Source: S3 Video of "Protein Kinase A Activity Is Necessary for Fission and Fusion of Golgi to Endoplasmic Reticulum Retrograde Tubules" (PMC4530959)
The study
The authors treat cultured cells with brefeldin A (BFA), a fungal metabolite already known to send Golgi proteins back towards the endoplasmic reticulum (ER) through tubules. They add PKA inhibitors to test whether PKA activity regulates this retrograde transport, using fixed and live cells.

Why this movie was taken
It is part of the live-cell series on BFA combined with a PKA inhibitor. A live NRK cell (rat kidney fibroblast line) expresses GFP-GRASP55, a GFP-tagged medial-Golgi matrix protein, shown in greyscale (brighter means more GFP). The cell is held at 37°C in 5 µg/ml BFA plus 100 µM myr-PKI-A, a myristoylated peptide inhibitor of PKA. Single panel, fluorescence microscopy with a 60x objective. The printed clock gives min:s after the start of treatment, from 18:20 to 33:15; 180 frames, so about 5 s apart. Scale bar 5 µm.

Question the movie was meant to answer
When PKA is inhibited during BFA treatment, where is GFP-GRASP55 found over time, and how do the labelled membranes change in shape and position, if at all?

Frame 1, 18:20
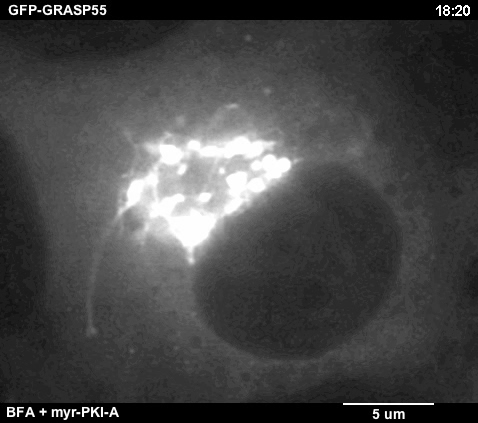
The Golgi of this NRK cell still holds most of its GFP-GRASP55 beside the nucleus after 18 minutes in BFA with PKA inhibited. GRASP55 is a lipid-anchored protein on the cytosolic face of medial-Golgi cisternae, where it helps link membranes, so it reports the Golgi's membrane scaffold rather than its luminal cargo. Normally Arf1, activated by exchange factors such as GBF1, recruits COPI coats that help balance traffic between Golgi and ER. BFA blocks some of those factors and the coats fall off. In many cells, Golgi membranes then extend tubules along microtubules, fuse with the ER and lose their enzymes to it, while some matrix proteins lag in remnants. In the study's BFA-only movie (S1), however, this same reporter fills tubules by about 4 minutes and has largely dispersed by 9:25, so its retention here at 18 minutes is already unusual. The experiment asks whether that retrograde route needs PKA.

Here the Golgi is a cluster of rounded, swollen-looking elements joined by thin bridges, though saturation hides their fine structure. Tubule formation is not abolished: one thin process runs roughly 7 µm into the cytoplasm, ending in a small bulb, and shorter spikes leave the cluster. The faint cytoplasmic haze could be cytosolic or ER-associated GFP-GRASP55. Without a pre-treatment frame of this cell, I cannot say how much has already left the Golgi, or whether the swelling is due to the drugs.

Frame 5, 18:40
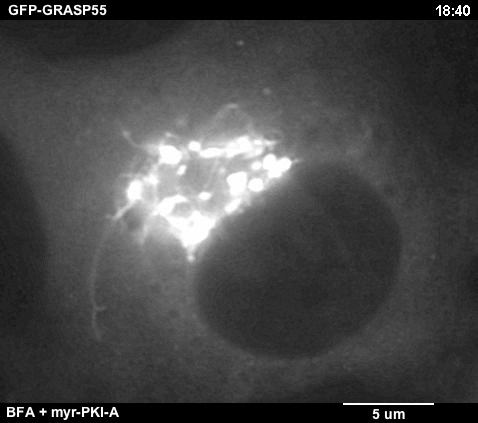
The Golgi holds its GFP-GRASP55 in place over these 20 seconds, while its thin tubules keep remodelling. The rounded bodies barely move relative to the nucleus. The long tubule persists without lengthening much; its tip drifts slightly and loses its distinct bulb, and by 18:40 a short side spur has appeared near the end. A second, shorter process on the side away from the nucleus has become clearer and now ends in a small knob. Such changes could reflect motors pulling membrane along microtubules, although neither is labelled.

In other BFA-treated cells, a tubule's fusion with the ER can drain Golgi enzymes within tens of seconds. No such collapse occurs here, so tubules and a retained scaffold coexist. Simple lagging of a matrix protein is a weak explanation, because in the study's BFA-only movie (S1) the same reporter leaves through tubules and has largely dispersed by 9:25. Impaired fusion or transfer with PKA inhibited fits better, though each movie follows only one cell. The dense mass beside the nucleus shows more internal texture as it dims slightly, which bleaching or focus could explain, so I would not call it GRASP55 release.

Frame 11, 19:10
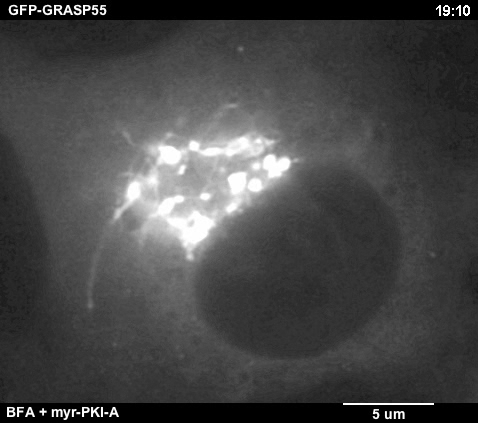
The Golgi's longest tubule pulls back toward the cluster without draining it. Its faint end held its reach until about 19:00, curling sideways, then lost about 1.4 µm in 10 seconds, leaving a brighter bulbous tip near where the side spur had sat. At 18:45 a spur sits about 1.4 µm closer to the cluster than at 18:40, and by 18:50 there is none, so either the side branch slid along the shaft or a second brief one formed.

Retraction could follow when the tip loses its motors or microtubule attachment and membrane tension draws it in; the bulb may be membrane gathering there. The end could also have been severed or left focus, though I see no detached piece. A productive fusion with the ER would be expected to draw membrane outward, but GRASP55 may not follow that flow, so its retention cannot exclude fusion elsewhere.

The swollen bodies stay put as the overall signal dims slightly. Some now show darker centres, compatible with GRASP55 on membrane around a swollen lumen, although less saturation could simply be revealing existing structure.

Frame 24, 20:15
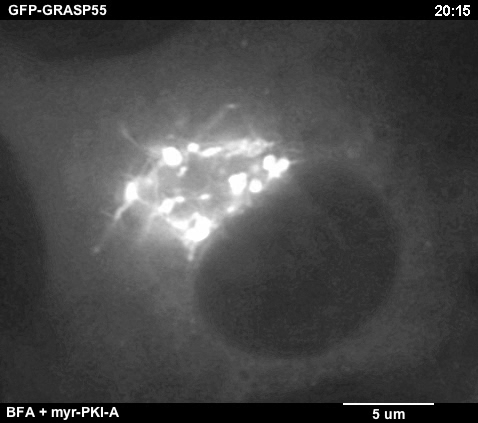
The Golgi keeps reeling in its longest tubule, and the membrane returns to the cluster rather than passing into the ER. The tubule shortens by about 3 µm in 65 seconds: over 1 µm in the first 10 seconds, then at about 0.03 µm/s, unevenly. Its small bulb stays at the tip throughout, which favours true retraction over the severing or focus loss I considered earlier. The shaft straightens from its curved path, as expected under membrane tension. The tip, however, is bent sharply sideways at 19:35 and again at 20:00, each time for only about 5 seconds. Such brief tugs suggest that the end still catches on something nearby, perhaps a microtubule, and this could slow the retraction, though that is a guess.

Other processes persist on the side away from the nucleus, and by 20:15 a short spur leaves the thick tubule base, so tubule remodelling continues. The swollen bodies hold their positions. As they dim slightly, the cytoplasmic haze does not rise and the nuclear-envelope rim gains no signal, so I see no sign of GRASP55 shifting to the ER. Bleaching remains a sufficient explanation for the dimming.

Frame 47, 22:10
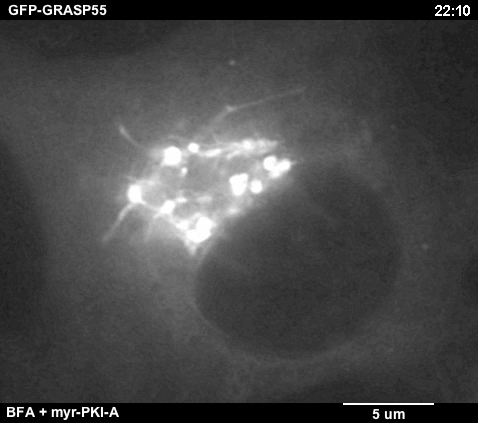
The Golgi sends out new membrane as its older tubule finishes pulling back, so PKA inhibition has not stopped tubule growth in this cell. The short process that ended in a knob gains a fainter second segment that reaches about 4.7 µm by 21:00, most of it within 20 seconds. It then draws back to about 2.6 µm by 21:20 and regrows to about 4 µm by 22:10. Extending by roughly 0.2 µm/s is plausible for a kinesin-type motor drawing membrane along a microtubule, and the quick reversal suggests that tension or loss of attachment opposes it. The old knob remains as a bend, perhaps where the tubule switched tracks or is anchored.

The former longest tubule shortens by a little under 1 µm early on, loses its tip bulb and spur, then stalls as a straight stub. A third process persists and ends with a thicker tip. From about 21:40 a faint tubule also leaves the large body beside the nucleus and begins to cross the nuclear area.

The swollen bodies stay in place, and some look slightly rounder and more separate as finer membrane between them fades, although dimming would also hide thin bridges. GRASP55 enters the new tubules without draining from the cluster, and the ER shows no gain. Tubule supply therefore does not look limiting, but the marker cannot show whether enzymes have left.

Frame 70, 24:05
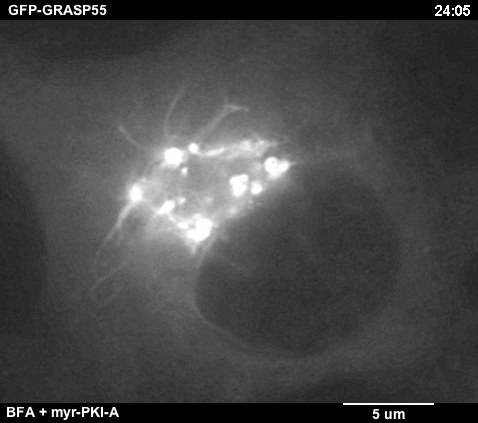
The Golgi keeps making tubules in several directions, but they grow and withdraw without emptying it. The segment that grew last interval shortens by about 3 µm, over 1 µm of it in the first 20 seconds. The bend stays put while the segment beyond it retracts, which strengthens the idea that it is anchored, perhaps where microtubules cross. At 23:15 a faint branch leaves this point, reaches about 2.5 µm by 23:25–23:30, then shrinks to a short stub that lingers to about 24:05.

From 23:10 a fine tubule extends from the outermost swollen body's process. A second strand, rooted near a neighbouring body, meets it at 23:20, and their joined outer part curls and loops until 24:05. The two strands appear separately at 23:15, which favours two tubules meeting over one folding back. Another tubule emerges by 23:45 and reaches about 3 µm by 24:05, and the one from the large body now runs about 2.5 µm over the nuclear area. Far more tubules are distinct now than at 20:15.

A swollen body beside the nucleus now shows a dark centre, supporting GRASP55 on membrane around a lumen, though less saturation may have exposed it. The ER still shows no gain in GRASP55, so retention continues despite active tubulation.

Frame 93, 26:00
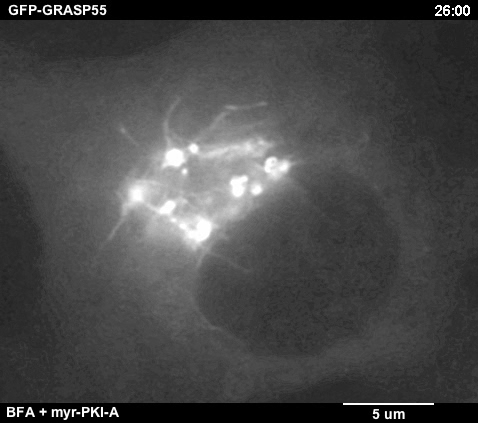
The Golgi's anchored tubule completes another cycle of growth and withdrawal, again without emptying its membrane into the ER. Its segment beyond the fixed bend regrows by about 4 µm between 24:05 and 25:20, then loses about 3 µm by 26:00. Repeated outgrowth along a similar path from one bend suggests reuse of the same microtubule, with motor pull alternating with membrane tension, though neither is labelled.

The looped strand comes apart into two tubules. It still joins the outermost body's process at 24:45, but a gap opens at 24:50. By 24:55 one part remains as that body's straight process, while the other shortens toward a neighbouring body with a small bulb at its tip. So two tubules had met end to side, either touching or briefly joined, and parting lets each withdraw to its own root.

By 26:00 the outermost swollen body looks more diffuse, with fine spikes around it, while its neighbours stay sharp. It could be starting to lose GRASP55 or unravel, or have shifted in depth. The other bodies stay put and the ER still shows no clear gain, so any dispersal is local so far.

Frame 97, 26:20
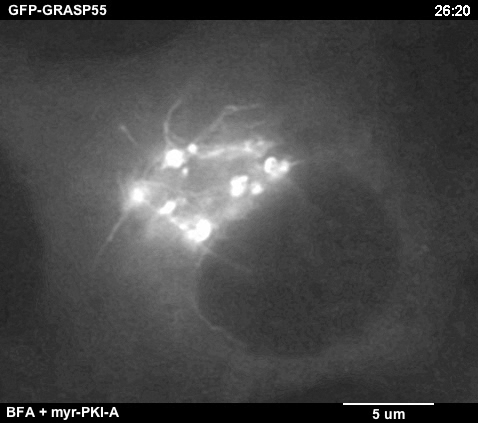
The Golgi keeps its GFP-GRASP55 in the same cluster over these 20 seconds, so the possible dispersal of the outermost swollen body has not become a rapid collapse. That body keeps a bright core, with fine spikes and veil-like membrane fanning out around it. Its neighbours stay sharp, which suggests either slow local remodelling into fine tubules or simply a different depth. Its main process reaches almost 1 µm farther by 26:10 and mostly comes back by 26:20, so this body's tubule is still being pulled and released, though its tip is faint.

The tubule with the fixed bend has stopped its fast withdrawal: its outer segment fades but shortens only slightly, and the curved tubule nearby holds its reach. A short segment beyond the cluster still has no visible connection to it; it could be a severed piece or a tubule whose base lies out of focus. A fine line follows part of the nuclear margin, perhaps a tubule, but with no full envelope rim or rising haze it is not evidence of GRASP55 entering the ER.

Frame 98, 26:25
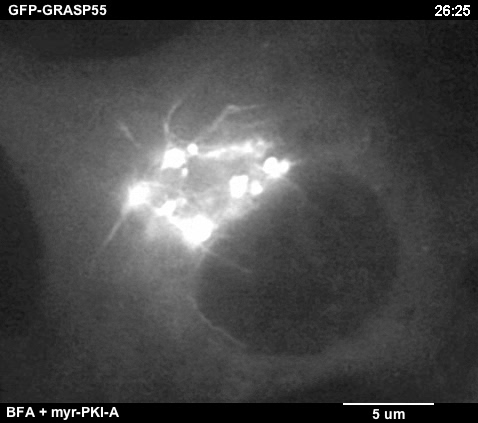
The Golgi does not visibly reorganise over these 5 seconds: its swollen bodies keep their positions and its tubules keep nearly the same paths. All the bodies brighten at once and their dark centres fill in, while the darkest areas get darker. That is a stretch of display contrast (bright signal scaled up about 1.26-fold), not recruitment of GRASP55, so neither brightness nor apparent body size can be compared across this step. After allowing for it, no body gains or loses measurable signal.

The outermost body's larger, brighter appearance therefore says nothing for or against its dispersal, and that question stays open. It keeps its bright core and its process. A fine tubule from the large body beside the nucleus, already present, runs nearly 3 µm across the nuclear area, so it probably passes over or under the nucleus. The detached-looking segment also persists. The steadier cytoplasmic haze is not evidence either, because the same stretch leaves mid-level signal almost unchanged; the absence of an ER network or a complete nuclear rim is what shows no shift of GRASP55 into the ER.

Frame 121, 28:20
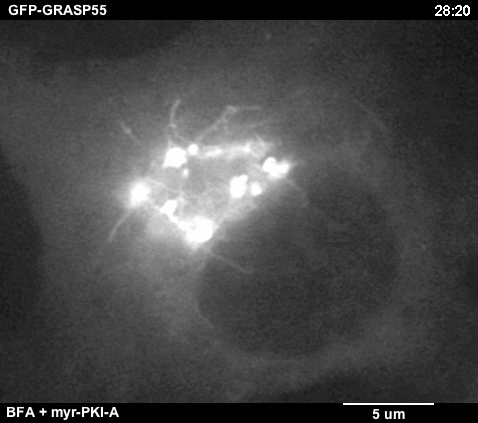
The Golgi keeps its GFP-GRASP55 in the swollen bodies while fine tubules go on growing and withdrawing. From the paired bodies at the nuclear edge, a tubule extends across the nuclear area to nearly 4 µm by about 27:10 and holds that reach to 28:20, its outer half becoming fainter but not disappearing. The outermost body's process shortens by about 0.7 µm, and a side branch on another curved tubule appears around 27:40 and is gone by 28:00. The fixed bend and its short outer segment hold. The unattached segment forks into a Y around 27:15–27:25 and becomes straight again, so it is still being pulled on.

The far end of the line along the nuclear margin advances and retreats, becomes wavy, then ends nearly 2 µm shorter; that favours a moving tubule over nuclear envelope. A faint line appears beyond the nucleus around 27:50 and advances to about 2.7 µm by 28:20. That movement also favours a tubule over ER, and a faint arc hints that it leads back to the cluster.

The elongated membrane linking bodies looks dimmer and more broken, but it fades in proportion to the cytoplasm, so bleaching is enough to explain it. Retention continues, though enzyme loss cannot be seen with this marker.

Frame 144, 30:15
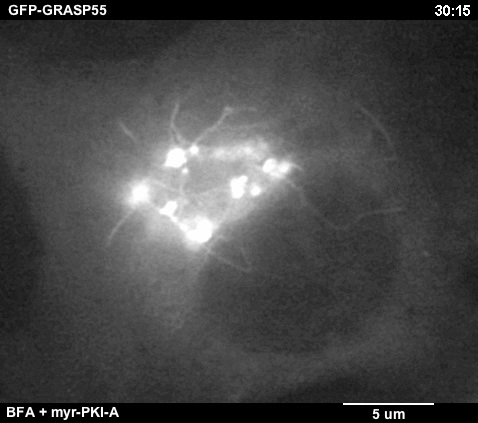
The Golgi drives one tubule from the paired bodies at the nuclear edge right across the nuclear area, its longest reach so far, while the cluster keeps its GFP-GRASP55. The tubule grows in a nearly steady advance: from about 4 µm at 28:20 to about 6 µm by 28:50–29:00, then to about 8 µm by 30:05. Its path turns sharply over the nucleus, which suggests a switch to a crossing microtubule. The overall pace of about 0.04 µm/s is several times slower than the bursts of the bent tubule, perhaps because motors are fewer or tension is higher; neither was labelled. Its outer part dims in some frames, more like focus drift than withdrawal. Even this reach is not followed by visible draining of its parent bodies.

The tubule from the large body stays folded back at its tip into a hook, and the line along the nuclear margin withdraws and is gone by about 29:40, again favouring a mobile tubule over envelope. The line beyond the nucleus lengthens to about 4 µm by 29:00 and stays a single unbranched strand, so it too is probably a tubule rather than ER network. The elongated membrane loses its brighter patches, but it still fades in step with the cytoplasm, so defocus or bleaching could explain it and the ER shows no clear gain.

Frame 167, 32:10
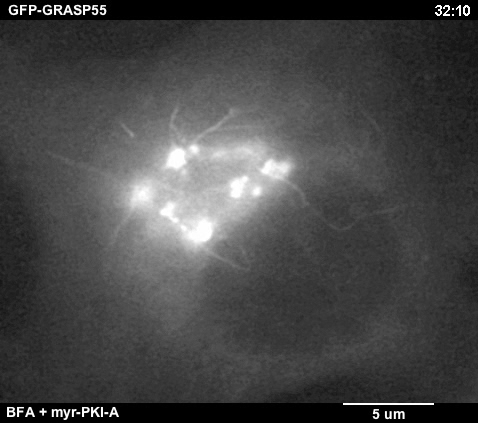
The Golgi sends a new tubule outward from its outermost swollen body, away from the nucleus, yet the cluster still keeps most of its GFP-GRASP55. The tubule is not clear at 30:55, but by 31:10 it reaches roughly 4 µm, and by 32:10 about 5 µm. That burst, followed by slower extension, fits motor-driven pulling along a microtubule, though focus may affect how much of the faint tip is seen.

The tubule across the nuclear area behaves differently: it holds its winding path and nearly 8 µm reach for almost two minutes. It may be held along microtubules or tethered at its tip. Even if it touches the ER, its parent bodies do not drain into it.

The unattached segment curls into a hook at 31:10 and straightens by 31:30, favouring a severed membrane piece over a tubule with a hidden base. By 32:10 all the bodies dim together and the paired ones look more irregular, but the ER haze does not rise, so bleaching or focus is likelier than GRASP55 release.

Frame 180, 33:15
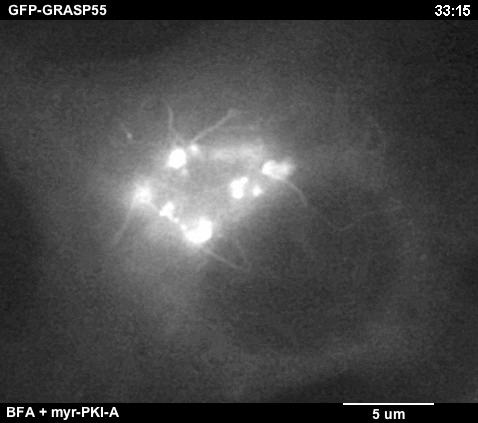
The Golgi loses its newest tubule abruptly and still keeps its GFP-GRASP55 in the cluster. The roughly 5 µm process leaving the outermost swollen body is straight at 32:20, kinks at 32:25 and is almost gone 5 seconds later, with only a faint piece left at 32:35. Withdrawal would need about 1 µm/s, roughly ten times faster than the first long tubule's quickest retraction. The kink suggests sudden loss of tension, so release or severing is likely, though a shift out of focus remains possible. Its parent body does not drain, so nothing suggests a productive fusion with the ER.

The tubule over the nucleus keeps its path, though its outer part fades and reappears, more like focus drift than repeated withdrawal. The unattached segment condenses to a dot with a faint tail, as a severed tubule might when it rounds up.

After 33 minutes, the swollen bodies hold their places and neither ER network nor nuclear rim gains clear GRASP55. The study's BFA-only movie (S1) shows the same reporter largely dispersed by 9:25, so this long retention fits a block of Golgi-to-ER transfer after tubules form. That is one cell per condition, and enzyme return is not reported by this marker.

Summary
GRASP55 sits on the cytosolic face of Golgi cisternae, so GFP-GRASP55 follows the Golgi's membrane scaffold. BFA prevents Arf1 activation and strips COPI coats; in many cells, the Golgi then forms tubules that fuse with the ER. Here, with the PKA inhibitor present, the Golgi is already a cluster of swollen bodies with tubules at 18:20. Its first long tubule, about 7 µm, withdraws between 19:00 and 20:15. Others grow, bend, branch and retract, one repeatedly extending 4–5 µm beyond a fixed bend (20:35–26:00), and two meet and part (23:20–24:50). Tubules accumulate, from about three clear ones at 20:15 to about eight by 28:20–32:10. From 28:20 to 30:05 one advances across the nuclear area, from about 4 to 8 µm; another leaves the outermost body by 31:10 and vanishes abruptly at 32:25–32:35. Motor pulling along microtubules opposed by membrane tension would explain this, though neither was labelled. The main bodies hold their places throughout, and the ER gains no clear GRASP55.

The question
With PKA inhibited during BFA, GFP-GRASP55 stays mainly in swollen bodies beside the nucleus from 18:20 to 33:15, with a little in thin tubules. The tubules multiply and keep remodelling, while the bodies barely move and none drains visibly. The elongated membrane fades in proportion to the cytoplasm, as bleaching would produce, rather than at its gain; saturation and changed display scaling at 26:25 prevent firmer amounts. The movie answers the descriptive question for this one cell and interval. On its own it cannot show PKA's role, but the companion movies help: in BFA alone (S1) the same reporter fills tubules by about 4 minutes and largely disperses by 9:25, whereas with the inhibitor (S2) it stays in the Golgi to 51:00. GalT-YFP, a Golgi enzyme, is mostly lost by about 14 minutes in BFA (S6) but remains bright in the Golgi at 15:01 with the inhibitor (S7). So ordinary lagging of a matrix protein is unlikely; a block after tubule formation, at or before fusion with the ER, fits best. Fusion itself is not seen, and each movie shows one cell.

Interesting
1. One tubule keeps a bend in nearly the same place from about 20:35 to 33:15 while its outer segment grows and retracts, then dwindles. It may be anchored at an ER contact or microtubule crossing. The persistence is clear; the cause is a guess. Imaging ER and microtubules together, then adding nocodazole, would test it.

2. Tubules become more numerous while the bodies do not empty. Growth may continue while fusion, which would normally consume the tubules, is blocked. I am confident of the increase over the nucleus and beyond it, less near the cluster, where early glare could hide short tubules. Counting tubules in many cells with and without the inhibitor would test it.

3. The tubule over the nucleus keeps its path for about three minutes (30:15–33:15) without draining its parents. It may be tethered but unfused, or fused with GRASP55 held back. I am confident it persists, not why. A photoactivatable Golgi enzyme and an ER marker, with and without the inhibitor, could distinguish these.

